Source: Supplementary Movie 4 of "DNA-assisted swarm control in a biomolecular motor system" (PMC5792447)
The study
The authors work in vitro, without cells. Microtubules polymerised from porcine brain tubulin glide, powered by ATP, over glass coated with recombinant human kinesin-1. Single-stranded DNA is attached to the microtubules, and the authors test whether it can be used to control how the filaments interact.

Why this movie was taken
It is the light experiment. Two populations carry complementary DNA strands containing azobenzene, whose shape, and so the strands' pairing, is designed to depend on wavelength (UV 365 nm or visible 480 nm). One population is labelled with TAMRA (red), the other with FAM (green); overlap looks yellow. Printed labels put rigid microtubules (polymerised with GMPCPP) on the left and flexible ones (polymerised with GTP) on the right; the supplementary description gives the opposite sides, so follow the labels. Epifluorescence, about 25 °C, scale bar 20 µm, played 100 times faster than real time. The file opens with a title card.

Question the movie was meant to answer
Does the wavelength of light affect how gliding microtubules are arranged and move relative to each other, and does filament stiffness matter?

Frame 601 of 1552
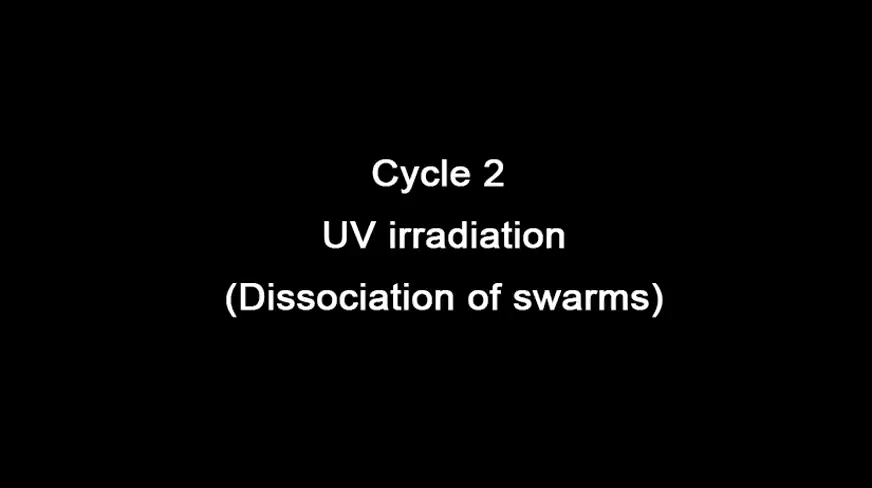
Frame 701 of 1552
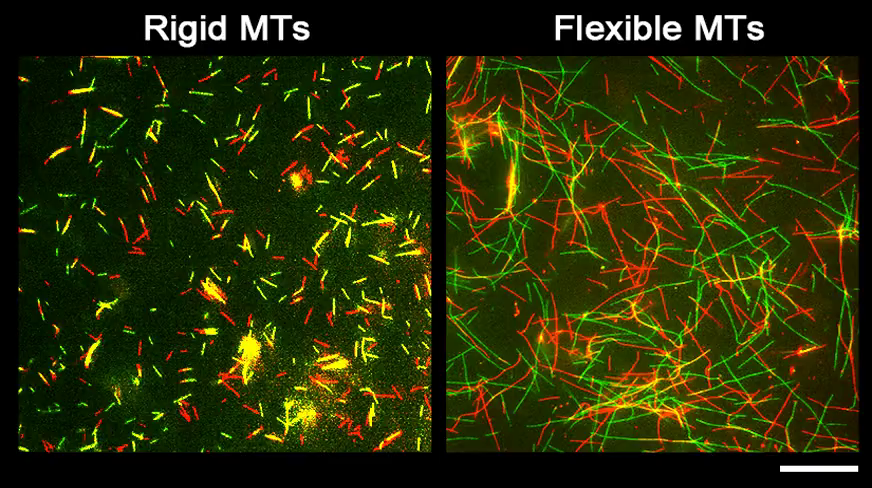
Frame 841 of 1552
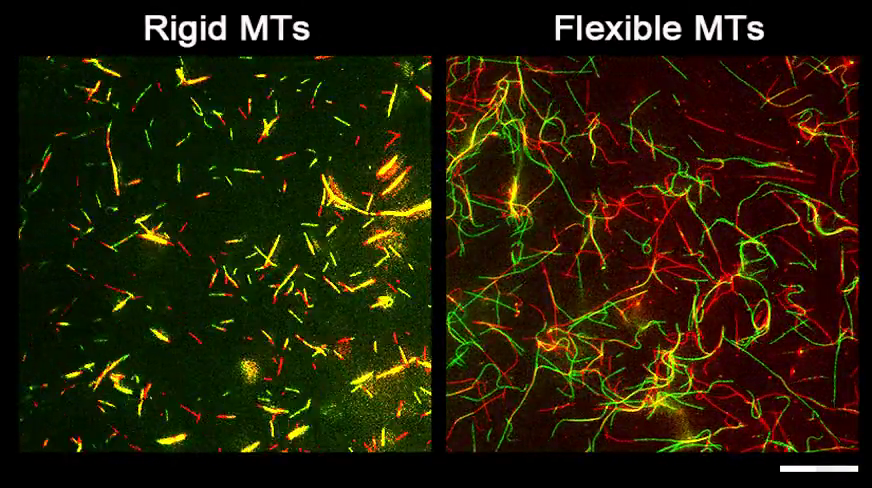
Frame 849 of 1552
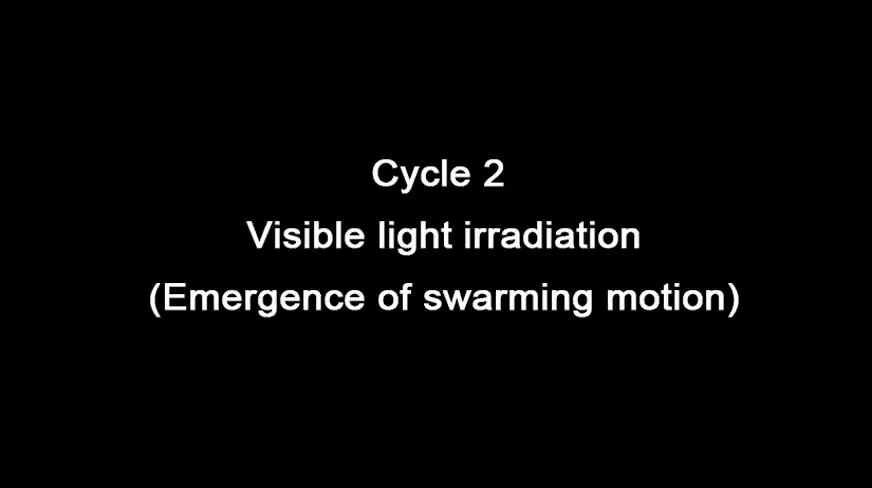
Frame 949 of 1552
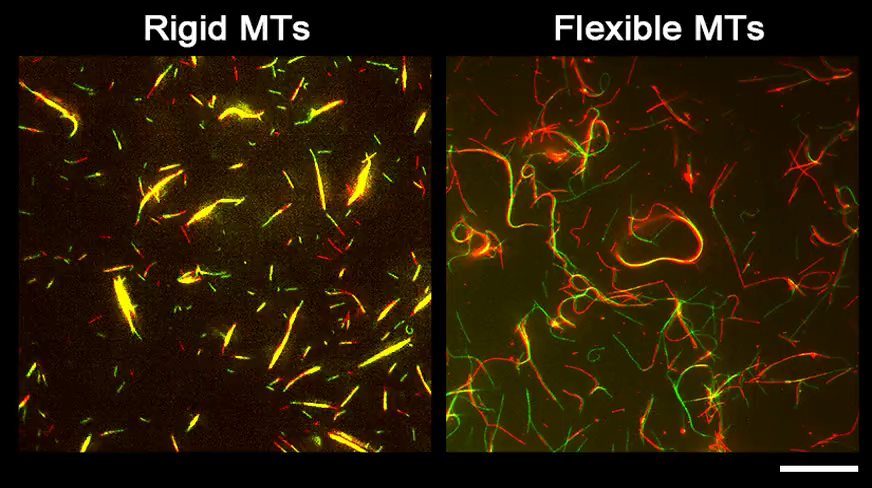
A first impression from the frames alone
Flexible filaments go from straight to strongly curved within one segment. Seen: filaments begin mostly straight and become arcs, tangles and small loops by 841, while one dense bundle stays nearly fixed. Inference: progressive pinning and buckling could do this, but so could a change in the filaments themselves, such as photodamage or softening of the lattice by moving motors. Known: kinesin activity and illumination can both damage microtubules. If curvature is acquired during imaging, loop formation partly reflects filament history and not only initial stiffness or DNA pairing.

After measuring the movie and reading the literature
Crowded gliding microtubules bend; three isolated ones stayed straight
In one clip labelled UV, crowded flexible microtubules went from nearly straight to bent and looped, while the only three isolated ones that could be followed stayed straight under the same light, which fits motors pushing filaments caught on neighbours better than a general softening, although neither cause was tested.

What cannot be settled comes first: no clip changes light dose, DNA or motors alone, so the cause of the bending is inferred, and only three isolated filaments could be followed.

The bending is real. In the flexible panel after the cycle 2 UV card, about 15 images of one field show filaments going from nearly straight to arcs and loops. Mean curvature doubles, 0.061 to 0.123 per um (ratio 2.02, 1.66-2.47); dimming and noising the first image does not imitate it. It happens strongly in 1 of 3 UV clips: cycle 1 gains 1.29, cycle 3 none (1.02).

The reader asked whether the filaments soften or are only held and pushed, and named a refutation: curvature rising only in filaments at contacts. For pieces 9-30 um long, touching ones go 0.059, 0.092, 0.140 and free ones 0.047, 0.053, 0.045. The three tracked free filaments, all red, glide 9-12 um and stay below 0.045 (3 of 3), although two rise slightly. Curvature is greatest near crossings, and three hand-picked examples show one end held while the rest folds into a hook or S.

Several measurements go the other way. Curvature more than 4 um from a crossing also nearly doubles. Free pieces 6-9 um long end higher than they began. Free pieces in the visible clips can be strongly curved. Cycle 2 visible starts at 0.149, so bends or damage could carry over; cycle 3 UV, though, starts at 0.074. Free flexible filaments in Movie 2 are steady in time but not straighter. Softening is therefore less likely, not excluded.

Why are filaments held? The network barely moves (correlation 0.92 against 0.61 in Movie 2). Red-green overlap rises 0.15 to 0.28 over a flat null of 0.06, also in the rigid UV clips, while linker-free controls stay low. Green viewing light, 460-500 nm at full transmittance, includes the 480 nm pairing wavelength. Re-pairing by the viewing light is thus plausible but untested; crowding could raise overlap too, and in cycle 3 overlap rises without curvature.

The paper shows stills and association ratios in Fig. 5 and does not describe this bending. Buckling of pinned gliding microtubules is already known (PMC9719553), and PMC13159159 finds no progressive curvature rise during buckling. What is left is a caution: in this clip loops partly reflect contact history, and a clip marked UV may not stay in the off state.

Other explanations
(1) Photodamage or softening of the filaments as main cause (about 12%). For: some free pieces in visible clips are curved; cycle 2 visible starts at 0.149, above cycle 1 visible (0.087) and near the end of cycle 2 UV (0.123), which would fit retained damage or retained bends; curvature rises far from crossings too. Against: 3 of 3 tracked free filaments; cycle 3 UV starts at 0.074 and does not rise. Fields and light doses differ and are not documented; damage confined to bent filaments is not excluded. (2) Stalled or photodamaged motors acting as surface pins (about 35% as a contributor, compatible with the main reading). For: the slow network; the 3 free filaments move only about 0.02 um/s if 30 fps and 100x hold (frame rate assumed). Against: those 3 keep gliding on the same surface. (3) Crowding without DNA pairing as the main holder (about 40%). Same-colour-only contacts were too few to decide (0-1 late, long pieces); low-overlap pieces also rise, 0.056 to about 0.08-0.12. (4) Splice, focus, bleaching or display artefact (<3%): continuous images and degrade control.

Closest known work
Nearest: PMC9719553 (opened, passages): gliding microtubules pinned at the tip buckle and build up high curvature, smooth gliders do not; 111 of 116 breaks occurred while pinned; sees no degradation by motors. Same kind of bending; left as new here is only the setting, a dense two-colour DNA-bearing network in a clip labelled UV, plus the untested re-pairing idea. PMC13159159 (opened, passages): kinesin-driven buckling with no progressive rise in mean curvature, so no sign of lasting softening; filaments held by design. PMC4657045 (opened, passages): buckling on kinesin under external compression. PMC6079095 (opened, passages): stiffness and length set DNA-swarm mode; no bending time course seen. PMC7476543 (opened, passages): review repeating the light control; no buckling or viewing-light comment seen. PMC8866476 (opened, passages): path versus filament persistence length. Abstract only: PMC12056559 (simulated pinned filaments), PMC7611741 (motors remove tubulin from the lattice).

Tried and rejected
Bleaching/threshold artefact: degrade control did not reproduce the rise. First free/contact split: few, mostly short free pieces (6-12 per image, means 0.029-0.082, no trend), replaced by length-matched pieces and tracks. Same-colour-only contacts: too few. Other-colour overlap as predictor: both classes rise, so pairing and steric contact are not separated. Light dose as predictor: not testable, doses and fields undocumented. Needed but impossible here: the same field without viewing at 460-500 nm, without p-DNA, with scavenger or dose changes, and raw data with many isolated filaments. Gliding speed depends on an assumed 30 fps.

